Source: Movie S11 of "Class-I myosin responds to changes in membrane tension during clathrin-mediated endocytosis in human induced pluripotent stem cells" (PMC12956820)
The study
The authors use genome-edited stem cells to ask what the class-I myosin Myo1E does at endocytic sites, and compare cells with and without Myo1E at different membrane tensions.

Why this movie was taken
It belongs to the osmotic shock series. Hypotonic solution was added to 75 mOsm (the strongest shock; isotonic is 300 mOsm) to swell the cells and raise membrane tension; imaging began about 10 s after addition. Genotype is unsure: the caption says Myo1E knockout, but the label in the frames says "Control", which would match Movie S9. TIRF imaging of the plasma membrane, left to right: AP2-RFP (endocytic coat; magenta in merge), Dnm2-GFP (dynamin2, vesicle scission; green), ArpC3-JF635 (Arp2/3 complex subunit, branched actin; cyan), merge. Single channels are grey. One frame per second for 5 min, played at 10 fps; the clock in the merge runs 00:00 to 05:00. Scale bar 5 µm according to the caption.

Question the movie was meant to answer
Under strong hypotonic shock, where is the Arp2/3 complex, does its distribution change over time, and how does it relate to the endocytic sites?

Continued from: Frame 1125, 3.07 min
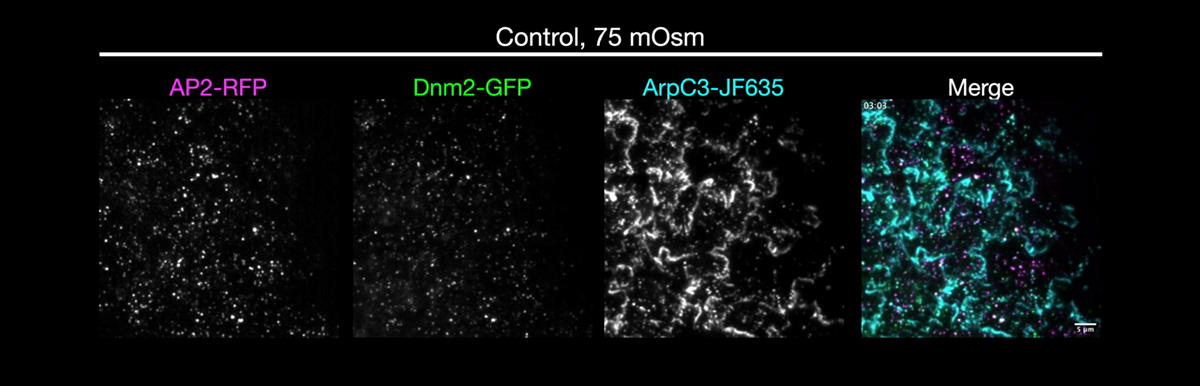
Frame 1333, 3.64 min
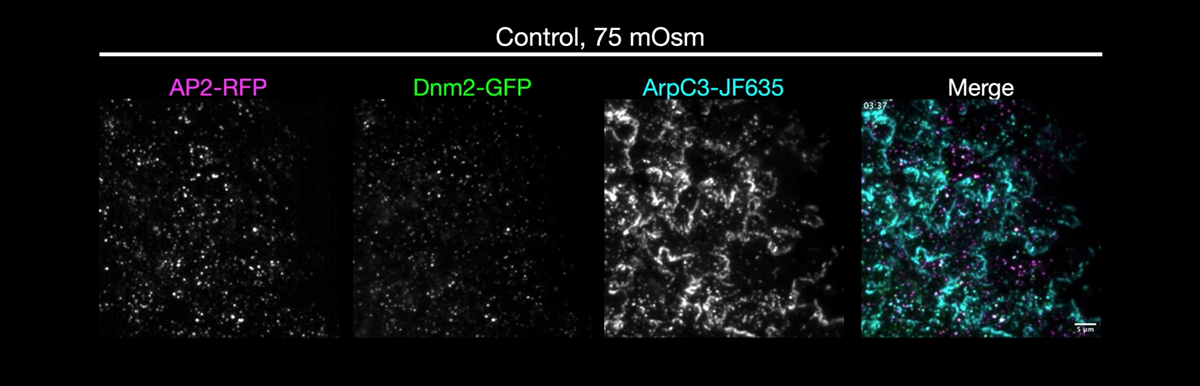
Arp2/3 networks are still being rebuilt locally at fixed membrane zones over these 34 s, and loss does not clearly dominate. The left side of the ring around the bare oval partly refills and its edge becomes more continuous, while the upper end of the right strand keeps fading and the loop becomes beaded. Toward the sparse side of the field, faint ArpC3 strands and arcs gain signal, while the V and the angular bracket stay in place. The strip beyond the lower AP2 cluster also keeps filling with small ArpC3 spots and short rods. Regrowth along a former line suggests that the zone still promotes nucleation after its actin is lost, though membrane settling back into the TIRF field could look the same. It also argues against bleaching alone explaining the earlier thinning.

The main AP2 clusters remain in ArpC3-poor membrane, so the renewed Arp2/3 is not collecting on them. Near the top of the ring a dynamin2-rich spot brightens strongly without an AP2 peak and with little ArpC3, so it is probably dynamin2 away from a coated pit. Scattered sites carry all three proteins and many bright coats persist, but stalled uptake remains unproven.

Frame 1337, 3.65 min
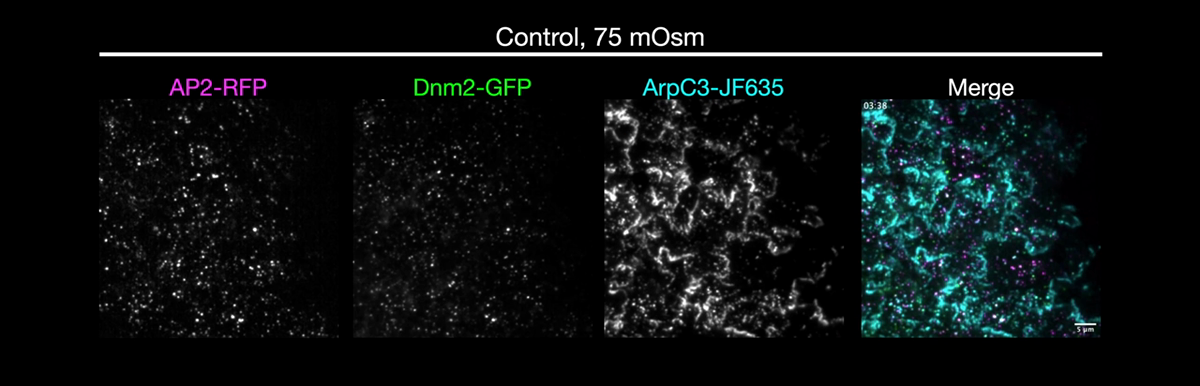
The system does not visibly change over this step, which spans one second on the movie's clock. The Arp2/3 networks keep their layout: the V, the angular bracket and the right strand beside the bare oval hold their outlines. The recently refilled upper left edge of the ring and the short strands at its lower end are also still there. They remain equally distinct as the faint background haze eases, so the regrowth I described over the previous 34 s is not a product of that haze, although membrane settling closer to the coverslip could still explain it. One second is too short to show whether nucleation at these zones continues.

Most small ArpC3 spots between the lines reappear in place and differ only by flicker, so none counts as new actin at a pit. The main AP2 clusters stay in ArpC3-poor membrane, the brighter dynamin2 puncta persist, and no site shows a convincing scission.

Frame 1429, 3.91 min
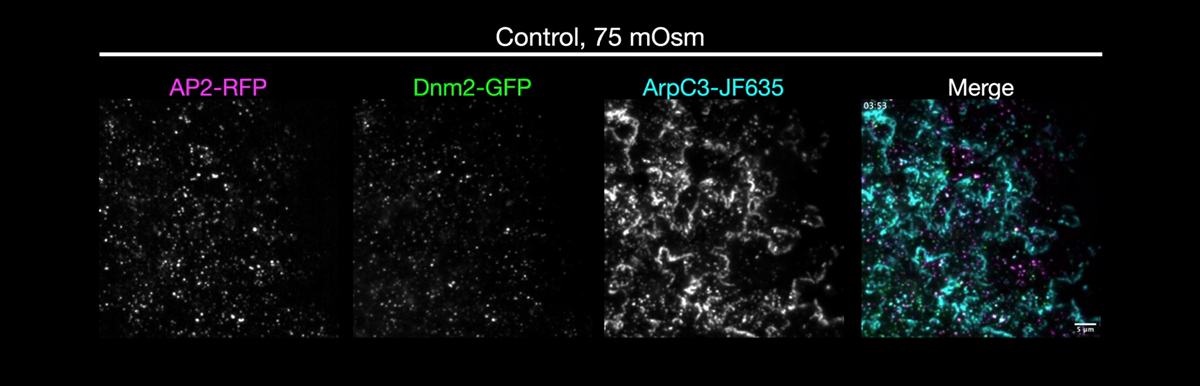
Arp2/3 networks continue to gain and lose actin on neighbouring stretches over these 15 s, with no net collapse and no advancing front. Between the V and the sparse side of the field, a faint ArpC3 strand gradually becomes more continuous and shows small side loops, while the outer arm of the angular bracket thins. The bracket's bend stays put, so the arm probably loses branched actin locally rather than moving as a whole. These opposite changes are hard to explain by bleaching or a uniform focus shift, although local changes in membrane contact with the coverslip could produce them. The ring around the bare oval keeps its general outline, but its recently refilled edge remains beaded, so that regrowth has not rebuilt a solid band.

The main AP2 clusters stay in ArpC3-poor membrane. One spot beside the lower cluster carries strong ArpC3 throughout, but most of its neighbours do not. Bright coats and dynamin2 puncta largely persist, which still does not establish stalled scission.

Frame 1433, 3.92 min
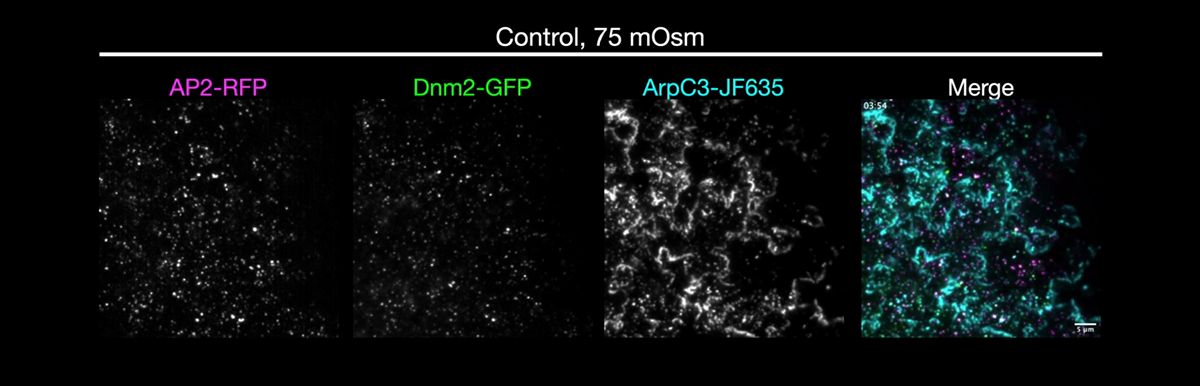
The system does not visibly change over this step, which spans one second on the movie's clock. The Arp2/3 networks keep their layout: the V, the angular bracket and the right strand beside the bare oval hold their outlines, and the strand with side loops toward the sparse side of the field stays as continuous as before. The opposite gains and losses on neighbouring stretches over the previous 15 s therefore show no abrupt step here. That fits gradual turnover of branched actin, but slow changes in membrane contact with the coverslip would look the same.

Small ArpC3 spots between the lines mostly reappear in place and differ only by flicker, so none counts as new actin at a pit. The main AP2 clusters remain in ArpC3-poor membrane, the brighter dynamin2 puncta persist, and no site shows a convincing scission.

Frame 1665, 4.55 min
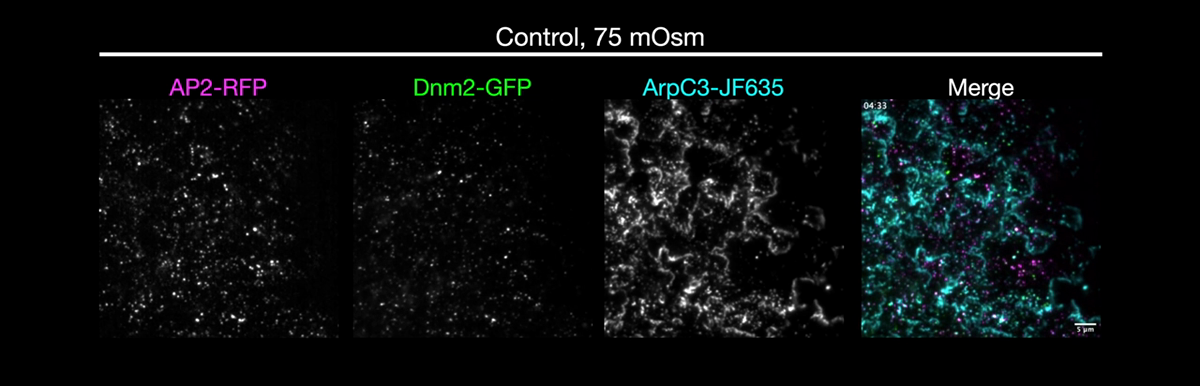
Arp2/3 networks keep remodelling at fixed membrane zones over these 39 s, and ArpC3 shifts toward the sparse side of the field. The strip beyond the lower AP2 cluster gains about a third in its share of ArpC3 and is now crowded with small spots and short rods, while the angular bracket narrows without moving. Near the sparse margin a faint curved ArpC3 strand becomes a more complete arc, the loop's outer arm refills, and the strands beside it form a clearer branching web. Bleaching may add to the general dimming but cannot make these gains; new nucleation can, as can membrane settling into the TIRF field.

The main AP2 clusters stay in ArpC3-poor membrane, so even late in the shock Arp2/3 has not shifted onto them as a group. A few long-lived coats are exceptions: two bright ones in the strip now carry strong ArpC3, and a coat at the edge of the lower cluster gains both ArpC3 and dynamin2. That fits late actin recruitment at slow sites, although the dense spots around the two in the strip could simply overlap them. The dynamin2-rich spot beside the bright upper coats lasts the whole interval without AP2 or ArpC3, so it is unlikely to be a stalled coated pit.

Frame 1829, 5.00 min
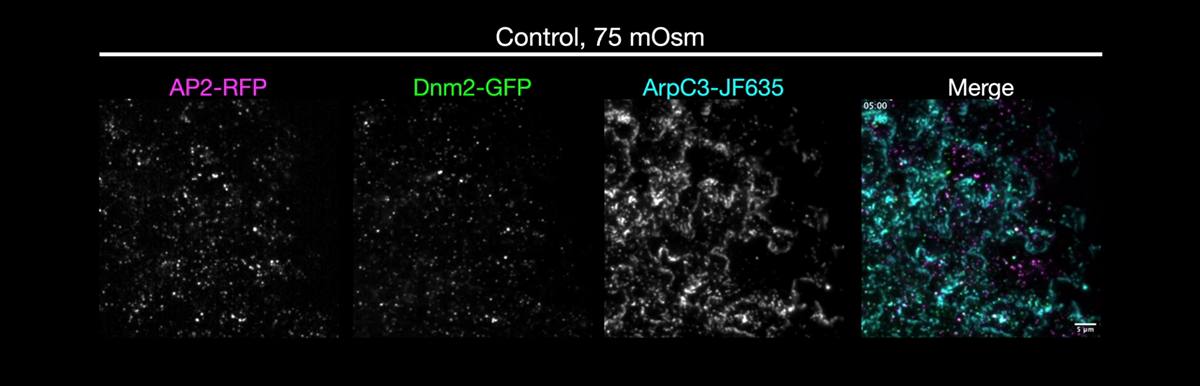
Arp2/3 networks end the movie still remodelling at fixed membrane zones, without collapsing or moving onto the main coat clusters. Over these 27 s the patch below the angular bracket loses some density, the upper end of the bracket curls into a small loop, and the arc near the sparse margin keeps gaining ArpC3, while the web beside the loop fades a little. The strip beyond the lower AP2 cluster reaches its densest, filled with ArpC3 spots and short rods. Local disassembly beside new nucleation probably explains this, although changing membrane contact with the coverslip could contribute; bleaching may account for the slight overall dimming.

The main AP2 clusters remain in ArpC3-poor membrane, and the dynamin2-rich spot by the upper coats persists without a coat. Across five minutes under strong hypotonic shock, most visible Arp2/3 therefore stays outside coats: lines condense early and then turn over slowly, and spots build up in one strip from about two minutes on. In that strip more of the ArpC3 spots coincide with dynamin2 than with AP2, and only a minority of coats carry ArpC3. Without pre-shock frames of these cells this cannot be pinned on tension, and one genotype cannot show what Myo1E does.

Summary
AP2-marked clathrin coats bend membrane into pits, dynamin2 cuts the vesicles free, and Arp2/3 builds branched actin that can help when tension resists bending; in similar stem cells it joins only some sites, mostly late and often stalled ones [PMC9217951]. At 00:00, about 10 s after the shock, Arp2/3 already lies mostly in broad patches, bands and arcs. By about 01:40 the patches have condensed into thin, winding lines, loops, a V and a ring. These then stay in place, with no advancing front, while single stretches lose and regain ArpC3. The reorganisation slows: the ArpC3 pattern correlates with itself 24 s later at 0.84 at the start and about 0.93 from 02:00 on. From about 02:00 small ArpC3 spots and short rods gather in one strip near the sparse edge, whose share of ArpC3 rises about fourfold between 01:40 and 05:00, while the bracket, thread and other lines thin. I think nucleation and disassembly shift along fixed membrane zones, although changing contact with the coverslip could contribute. Many bright coats keep their places throughout. Dimming of AP2 and dynamin2 may be bleaching.

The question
The movie answers partly. Most visible Arp2/3 lies outside endocytic sites, in large networks, and its distribution does change: patches first, then lines, then thinner lines plus a spot-filled strip. AP2 sites without dynamin2 carry ArpC3 no more often than chance. Sites with both AP2 and dynamin2 carry an ArpC3 spot in about 10 to 17% of cases for most of the movie, against 6 to 8% by chance, so a small minority probably recruits it; at 00:03 there is no excess. Arp2/3 does not move onto the main AP2 clusters as a group, but a few long-lived coats gain it late. Isotonic movies of the series also show ArpC3 mainly in networks outside coats, so that separation is not created by the shock. Compared with the isotonic control, this movie has longer lines and more persistent sites (about 67 to 77% of AP2 spots still present after 60 s, against 57 to 61%), which fits slowed uptake under tension, but it is one movie per condition and different cells. The labels in the neighbouring files are displaced from their captions too, so this is probably the control genotype; Myo1E's role cannot be read from it alone.

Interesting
1. Two bright AP2- and dynamin2-rich coats near the sparse edge have no ArpC3 at first and gain it gradually, one from about 02:00 and the other after 03:00, while AP2 and dynamin2 are still there. They may be stalled sites recruiting actin late. The gain is clear, but spots also fill the membrane around them, so overlap is possible. Tracking many sites against shifted controls, with a pH-sensitive cargo scission assay, would test it.

2. Arp2/3 lines fade and partly regrow along the same paths, as the left side of the ring does between about 03:00 and 03:37. Membrane folds or cell margins may hold nucleation factors there. The regrowth is fairly clear, the cause is a guess. A membrane dye, junction markers and WAVE or N-WASP, with photobleaching of ArpC3, would separate turnover from contact changes.

3. A very bright dynamin2 spot beside the upper coats builds up after about 03:10 and stays to the end without AP2 and with almost no ArpC3. It is therefore unlikely to be a stalled coated pit; it could be a dynamin2 aggregate, a clathrin-independent site or an internal compartment. Its persistence and lack of AP2 are sure, its identity is not. Clathrin and endosome markers would distinguish these.

